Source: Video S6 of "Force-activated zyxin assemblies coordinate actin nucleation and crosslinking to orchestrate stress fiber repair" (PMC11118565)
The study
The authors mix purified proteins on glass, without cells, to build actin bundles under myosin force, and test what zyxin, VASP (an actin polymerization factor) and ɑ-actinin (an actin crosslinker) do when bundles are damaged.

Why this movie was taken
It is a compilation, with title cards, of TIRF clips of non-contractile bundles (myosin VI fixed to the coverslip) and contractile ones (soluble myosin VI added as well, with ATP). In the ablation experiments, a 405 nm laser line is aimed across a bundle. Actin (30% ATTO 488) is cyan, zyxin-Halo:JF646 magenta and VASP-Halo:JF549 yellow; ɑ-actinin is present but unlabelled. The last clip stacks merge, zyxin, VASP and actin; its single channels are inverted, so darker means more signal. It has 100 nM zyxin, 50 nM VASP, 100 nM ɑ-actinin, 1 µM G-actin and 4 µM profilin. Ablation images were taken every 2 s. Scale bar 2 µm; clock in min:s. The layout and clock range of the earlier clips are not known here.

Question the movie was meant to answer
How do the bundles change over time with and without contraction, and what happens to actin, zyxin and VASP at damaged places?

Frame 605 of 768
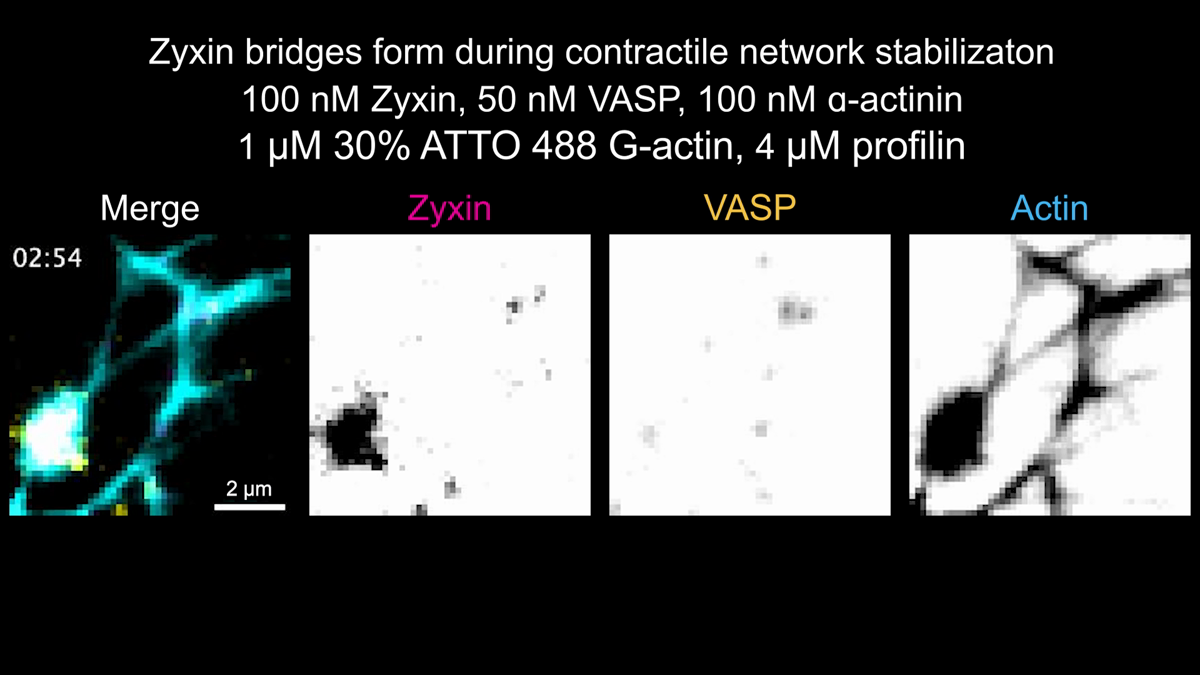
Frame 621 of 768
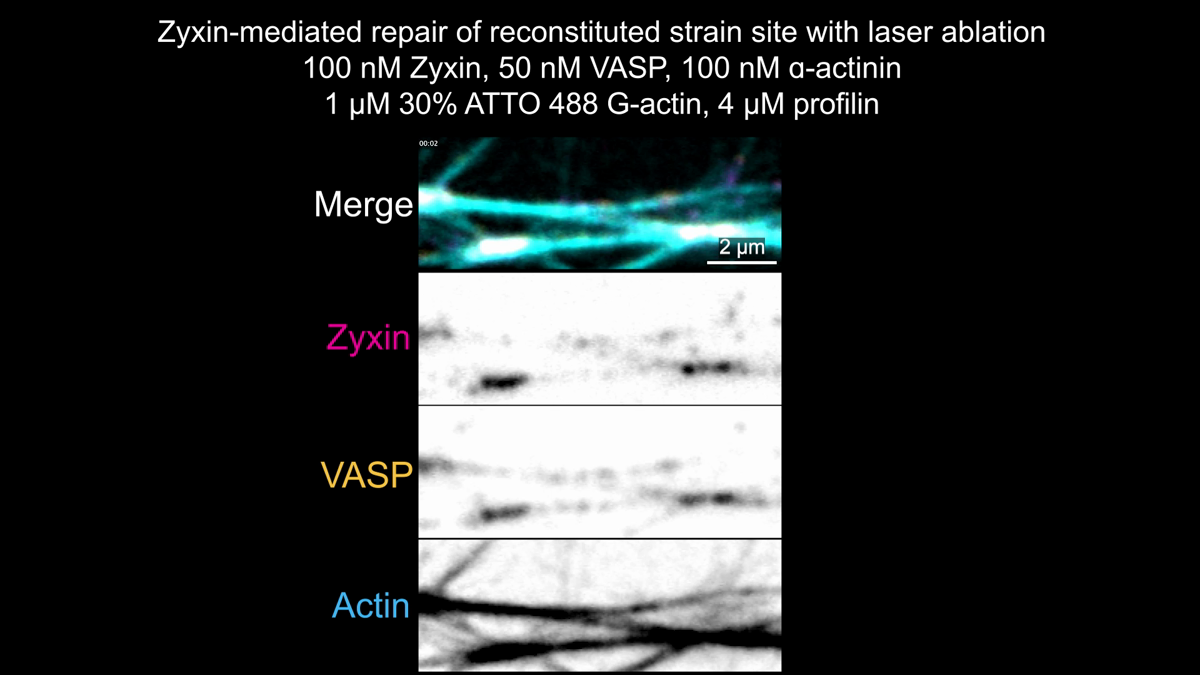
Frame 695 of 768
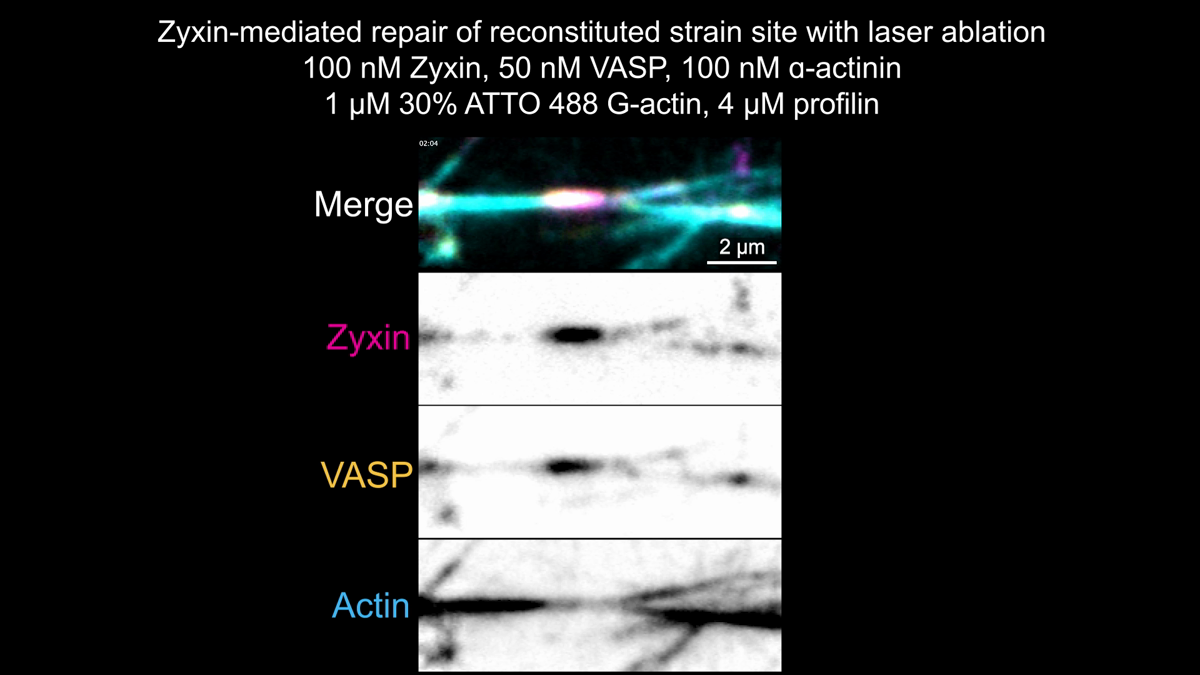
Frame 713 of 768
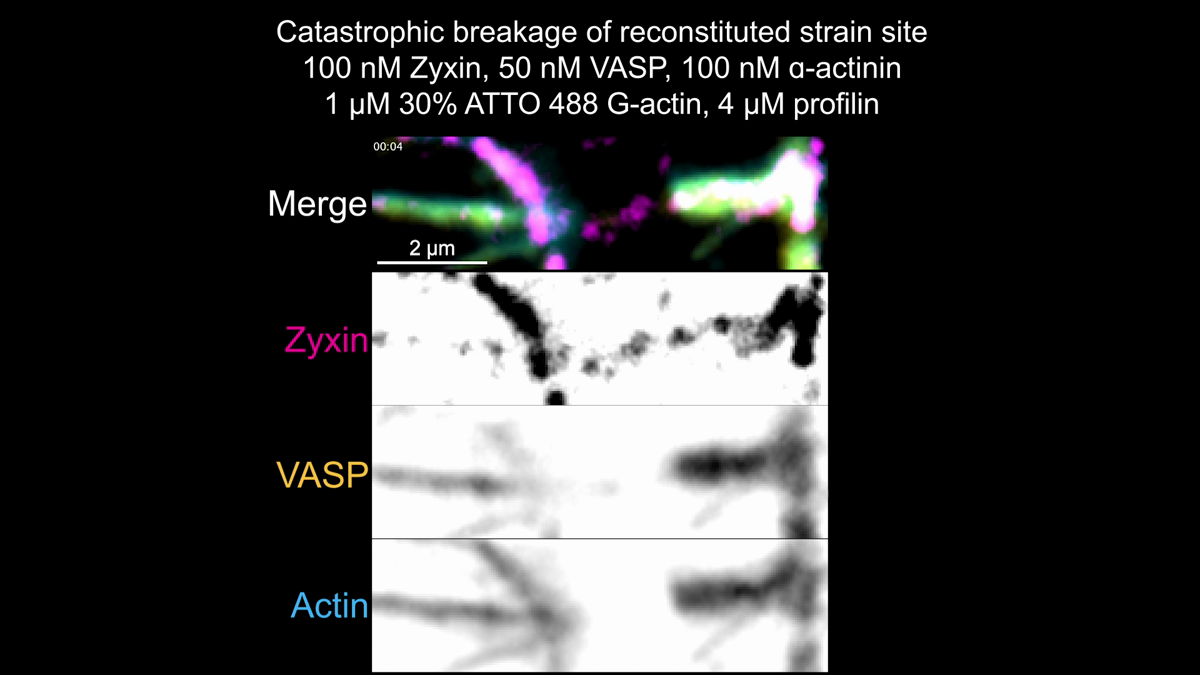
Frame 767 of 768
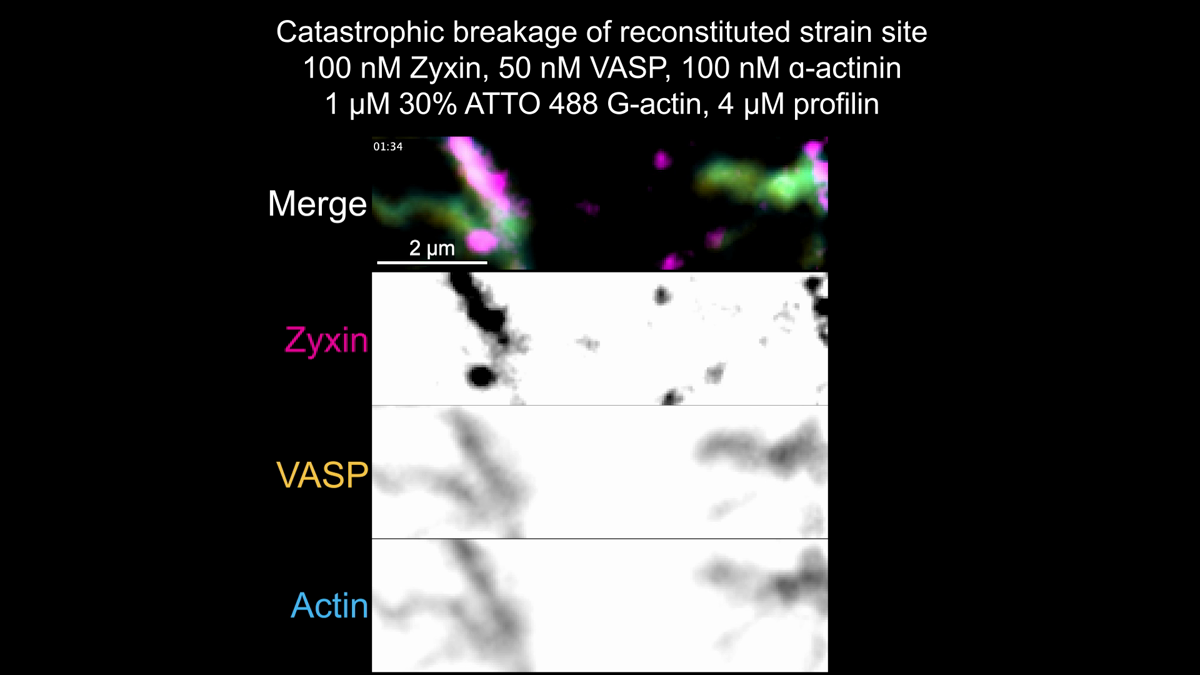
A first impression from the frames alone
Zyxin drops on the severed bundle within seconds, while VASP stays on the collapsed clump for longer. Before the cut, an elongated patch on the lower bundle is rich in both zyxin and VASP. After severing, zyxin there falls to a faint trace (about half lost in the first two seconds, per the earlier notes). The patch shortens into a compact clump in which VASP is still plain at the end. If unloading releases zyxin but not VASP, zyxin's binding reverses quickly with tension, and VASP can be held on slack actin by another route, such as direct filament or barbed-end binding. That would make zyxin a two-way reporter and separate VASP's arrival, which depends on zyxin, from its retention, which does not. Bleaching by the cut, loss of filaments from the patch and different panel contrast could all contribute.

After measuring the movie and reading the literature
Cut actin bundle loses zyxin and VASP together
When a laser cuts a tensed bundle of actin, all three released stubs that could be measured (two bundles) quickly lose zyxin, but VASP outlasts zyxin in only some of them and leaves faster in one, so the movie does not show that slack frees one protein and holds the other.

First, what fails or is missing. The claim that slack frees zyxin and holds VASP needs the same order on other stubs, unsaturated actin, and a mock exposure. The first could be tested and went against it: the right-hand stub of the very same cut bundle keeps 0.25 of its zyxin but only 0.07 of its VASP. The other two cannot be done from the published movie.

What is seen: a laser line cuts two bundles; the upper one forms a zyxin flash and is repaired, while the lower one lets go and its left stub shrinks. Zyxin falls in 3 of 3 measurable stubs, from 2 severed bundles. At clock 00:12 these have 0.18-0.29 of their zyxin, below all 10 regions not visibly released (0.50 or more); in the first step one such region, the near right junction at 0.47, overlaps, and later a dim bundle in clip 2 falls to 0.09.

VASP on the reported stub also falls to about a third when the clump is followed, with VASP/zyxin flat from 0.75 to 0.69 over 00:02-00:12. The later rise in this ratio is shared by uncut junctions and the flash. VASP clearly outlasts zyxin only on the clip 2 stump (0.58 against 0.29 at frame 717), where zyxin was saturated beforehand and some actin light in the VASP channel is not excluded.

Several measurements go against a simple 'nothing special' reading too. VASP drops in one step in 8 of 10 regions not visibly released, with actin at 0.80 or more. Corrected for the junctions, stub VASP is 1.45 and zyxin 0.50 in the first frame, though VASP is 0.62 by 00:12. VASP/actin rises on the clip 2 stump to 2.0. The cause of the VASP drop (bleaching, exchange or real loss) is untested.

Tension as the cause of zyxin loss is likewise an inference: filaments are leaving, zyxin/actin has no steady late trend, and in S7 a dim region lost half its zyxin before any cut.

The paper shows this clip in Figure 5E without comment on the stubs; Figure 5H shows zyxin leaving before VASP, but at repaired sites. In cells, relaxing drugs remove zyxin and VASP with very similar kinetics or equal time constants. So paired exit is the known pattern. What is left is a small observation: rapid zyxin loss on three purified stubs, with no consistent VASP retention.

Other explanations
1. Zyxin released by slack, VASP held by a zyxin-independent route (first reader). About 12%. For: clip 2 stump; corrected first frame on the left stub; VASP streak beyond visible actin. Against: right stub of the same bundle keeps 0.07 VASP and 0.25 zyxin; parallel raw fall; corrected VASP also lost by 00:12. In clip 2 VASP correlates with actin (r 0.74-0.80) and little with zyxin (0.21-0.26). Pure leakage of actin light is excluded, because VASP/actin at the diagonal strand falls 0.77 to 0.29 with actin 0.82; partial leakage is not.
2. Light and display effects account for most of the VASP pattern. About 13%. For: one-step VASP drop in 8 of 10 regions not visibly released, and in the right region of S7 (0.03 of the last pre-cut frame), with actin little changed; partial regain at several sites. Against a uniform bleach: clip 2 left bundle 0.90 and wall 1.0; clip 1 drop does not fade with distance. VASP below the display floor exaggerates losses; adding 0-30 grey levels keeps the order on the left stub. Real local loss of VASP is equally open.
3. Zyxin falls only because filaments leave. About 5% as whole cause. For: flat late zyxin/actin. Against: at 623 right-stub zyxin 0.25 with actin 0.69, though actin display may saturate.

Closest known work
Nearest opened: PMC4661603 (passages). At cell junctions Y-27632 removes VASP, zyxin and TES at once with very similar kinetics. Same: both leave on relaxation. Differs: cells and drug, not a cut purified bundle. Left as new: only that zyxin loss is visible within one decoded interval on 3 stubs in a purified system.
PMC3767655 (opened, passages): Y-27632 removes VASP and zyxin first from focal adhesions, both tau 7-8 min.
PMC11118565 (opened, source): force-dependent zyxin assemblies; stubs not measured.
PMC5477492 (opened, passages): zyxin and stress fibre elasticity; says severing drives contraction over seconds; cites Colombelli 2009, which I did not open and which may already show zyxin loss after cutting in cells.
PMC8112686, PMC3749209, PMC3711034 (not opened, search results only): zyxin dissociation and traction; LIM-domain recruitment to damage.

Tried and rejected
First-step ratio to actin: not used as proof, actin saturated in 38% of the tracked window at 621. Late VASP spot as retention: VASP also regains at the left junction (0.41 to 0.95), so rejected. Uniform VASP bleach: rejected (clip 2 wall and left bundle). Pure actin leakage into VASP in clip 2: rejected (diagonal strand). Junction-only correction as decisive: rejected, because the control choice matters (near right junction zyxin 0.47) and the first corrected frame depends on a VASP drop of unknown cause. Merge colours did not restore unsaturated actin. S7 duplicate frames 28/31 and 37/40 counted once.

